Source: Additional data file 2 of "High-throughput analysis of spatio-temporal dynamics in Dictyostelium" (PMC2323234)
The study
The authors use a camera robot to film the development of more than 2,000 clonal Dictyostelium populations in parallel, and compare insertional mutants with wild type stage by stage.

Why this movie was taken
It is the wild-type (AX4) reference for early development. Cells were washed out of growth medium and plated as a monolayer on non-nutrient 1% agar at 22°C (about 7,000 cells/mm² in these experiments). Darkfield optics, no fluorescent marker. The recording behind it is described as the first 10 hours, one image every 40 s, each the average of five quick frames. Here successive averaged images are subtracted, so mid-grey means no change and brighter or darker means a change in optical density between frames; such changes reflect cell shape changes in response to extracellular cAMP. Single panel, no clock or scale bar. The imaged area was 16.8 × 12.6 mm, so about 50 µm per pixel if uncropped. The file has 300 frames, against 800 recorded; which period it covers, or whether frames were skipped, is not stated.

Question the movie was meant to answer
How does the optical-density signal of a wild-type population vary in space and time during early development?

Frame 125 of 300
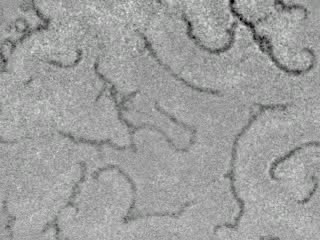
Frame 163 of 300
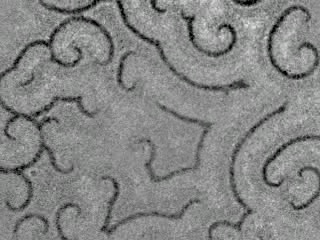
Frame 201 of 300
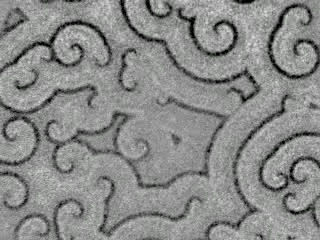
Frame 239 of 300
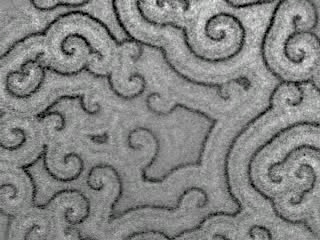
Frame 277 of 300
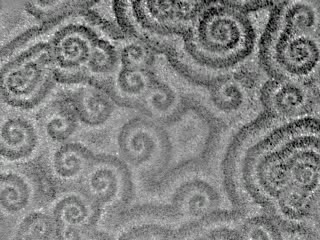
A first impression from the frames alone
Distant spirals keep almost the same relative phase while all of them quicken. Frames 154, 188, 201 and 231 show nearly the same picture: the diamond pocket at the upper-right junction, the fronts around the central territory and the crescent of the upper-right spiral recur together. Over these roughly 12 cycles the period fell from about 8 to about 6 frames (earlier notes and frame spacing). Stationary borders between spirals of equal period are expected. What is less expected is that separate cores shortened their period in step. The notes put the final local periods at 5.9-6.2 frames, and a difference that large held for 12 cycles would let the fastest and slowest slip by roughly half a cycle. So either the real spread is smaller than measured, or the cores are weakly coupled, or one developmental programme sets excitability equally across the plate.

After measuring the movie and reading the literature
Separate slime-mould spirals quicken alike without phase-locking
On one plate of starving amoebae, 24 rotating signal waves sped up along similar curves and their rates drew together (23 of 24 came closer to the median) before spreading again, but they kept slipping past one another, so they only look locked for a while.

First the limits. There is one plate. No second wild-type plate or isolated spiral was available, so generality and natural spiral rates are untested, and the delay explanation failed one of its tests.

The first reader asked how distant spirals could keep step while quickening. The recurrence is real but shorter than claimed. After removing the common quickening I followed 24 interior cores among about 30 persistent spirals. Frames 188-231 look alike because slip there has an SD of only 0.09 cycle over 7 turns. Frame 154 does not match 201 or 231. Over 154-231, about 12 turns, only 58% of pairs stay within a quarter cycle, and over 146-239 the extremes separate by 1.27 cycles. The spirals are not locked across the field. Local periods estimated from amplitude predict the slips with slope 1.01, a consistency check on the same signal. The paradox came from applying a later, wider period spread to frames when the true spread was 1-2%.

How that spread changes is the more interesting result. Core-frequency CV is 5.6% at frame 140, 1.1% at 210 and 2.4% at 250. In the first interval 23 of 24 cores approach the median; in the second 17 of 24 move away. It survives removing the extreme cores and one of each close pair. The raw movie of the same plate gives the same slips and dip, with a smaller later rise.

Why the rates converge is not settled. One shared curve entered at different times fits the steep phase and partly the later one. It does not predict the plateau: it beats the plain average in 10 of 24 cores. Order at frame 140 does not predict order at 210 (rho 0.23), and the later frequency minimum is not ordered by delay. Simple saturation at a maximum rate would converge equally well. Close neighbours slip less, but that rests on 8 pairs (p=0.04), so local coupling stays open. Faster cores lie nearer the edge of the field; density was not measured, and the dark centre also appears on a mutant plate, so it is probably illumination.

The source paper gives a population-averaged period that falls and levels off, and frequency variation across samples; no figure or S4 compares spirals within a plate. The nearest paper I opened, PMC10027319, shows spiral quickening and a shared period-excitability curve across replicates. What is left is a within-plate measurement of largely expected behaviour, awaiting another plate.

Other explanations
1. Weak coupling across the field: 0.05-0.1. Against: continuing slip; pair slip does not depend significantly on distance (Mantel rho 0.10, p=0.12). For: rates do converge, and 8 pairs closer than 30 px slip less (0.13 cycle, p=0.04), so coupling or shared medium between close neighbours is possible (0.3). The dip is unchanged with 18 cores at least 30 px apart.
2. Simple saturation: each core approaches a maximum rate set by the firing limit, without a shared clock. It predicts the convergence and fits the plateau as well as delay does; it does not by itself predict re-divergence. 0.35. Not separable here.
3. Local density or excitability sets rates: 0.4 as contributor. Slip correlates with early amplitude (rho 0.79), radius (0.71), brightness (0.59); brightness fails after adjusting for radius (0.30, p=0.16). The same dark centre appears on a mutant plate (Fig 4a), so it is probably illumination; density was not measured.
4. Plate-wide temperature or frame-interval change: may add to the common quickening; cannot by itself change the relative spread by scaling all cores equally. 0.1.
5. Analysis artefact: 0.03.
6. Chance matching frames: true for 154 vs 201/231, rejected for 188-231.

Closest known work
Nearest: PMC10027319 (opened, passages). Spiral-tip period falls from 5.5 to 3.5 min; excitability against period falls on one curve across replicates that differ in timing; authors propose feedback between wave period and excitability. Same: quickening and a shared curve despite differing timing. Left as new: spread of rates among many spirals at once on a plate, its narrowing and widening, and their slips.
PMC2699541 (opened, passages): developmental-path simulation with desynchronized cells, predicting spiral positions, not rates.
PMC6408547 (opened, passages): simulation in which target-centre frequency depends on density.
PMC2323234 (source, opened): population-averaged period only.
PMC5874059, PMC4938087, PMC8601469: not opened, search openings only.

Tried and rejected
Delay as sole cause: fails on the plateau, 10 of 24 cores (also R2 0.03). Fixed rate differences as sole cause: R2 -2.5 on the plateau. Field-wide distance-dependent locking: not significant. Brightness as density proxy: does not survive radius and is probably illumination. Single-pixel periods before frame 140: dominated by harmonics. Frame-by-frame registration to S1: ambiguous by one period; the whole-series best lag is 50 frames at 1:1. Searches found no direct precedent.

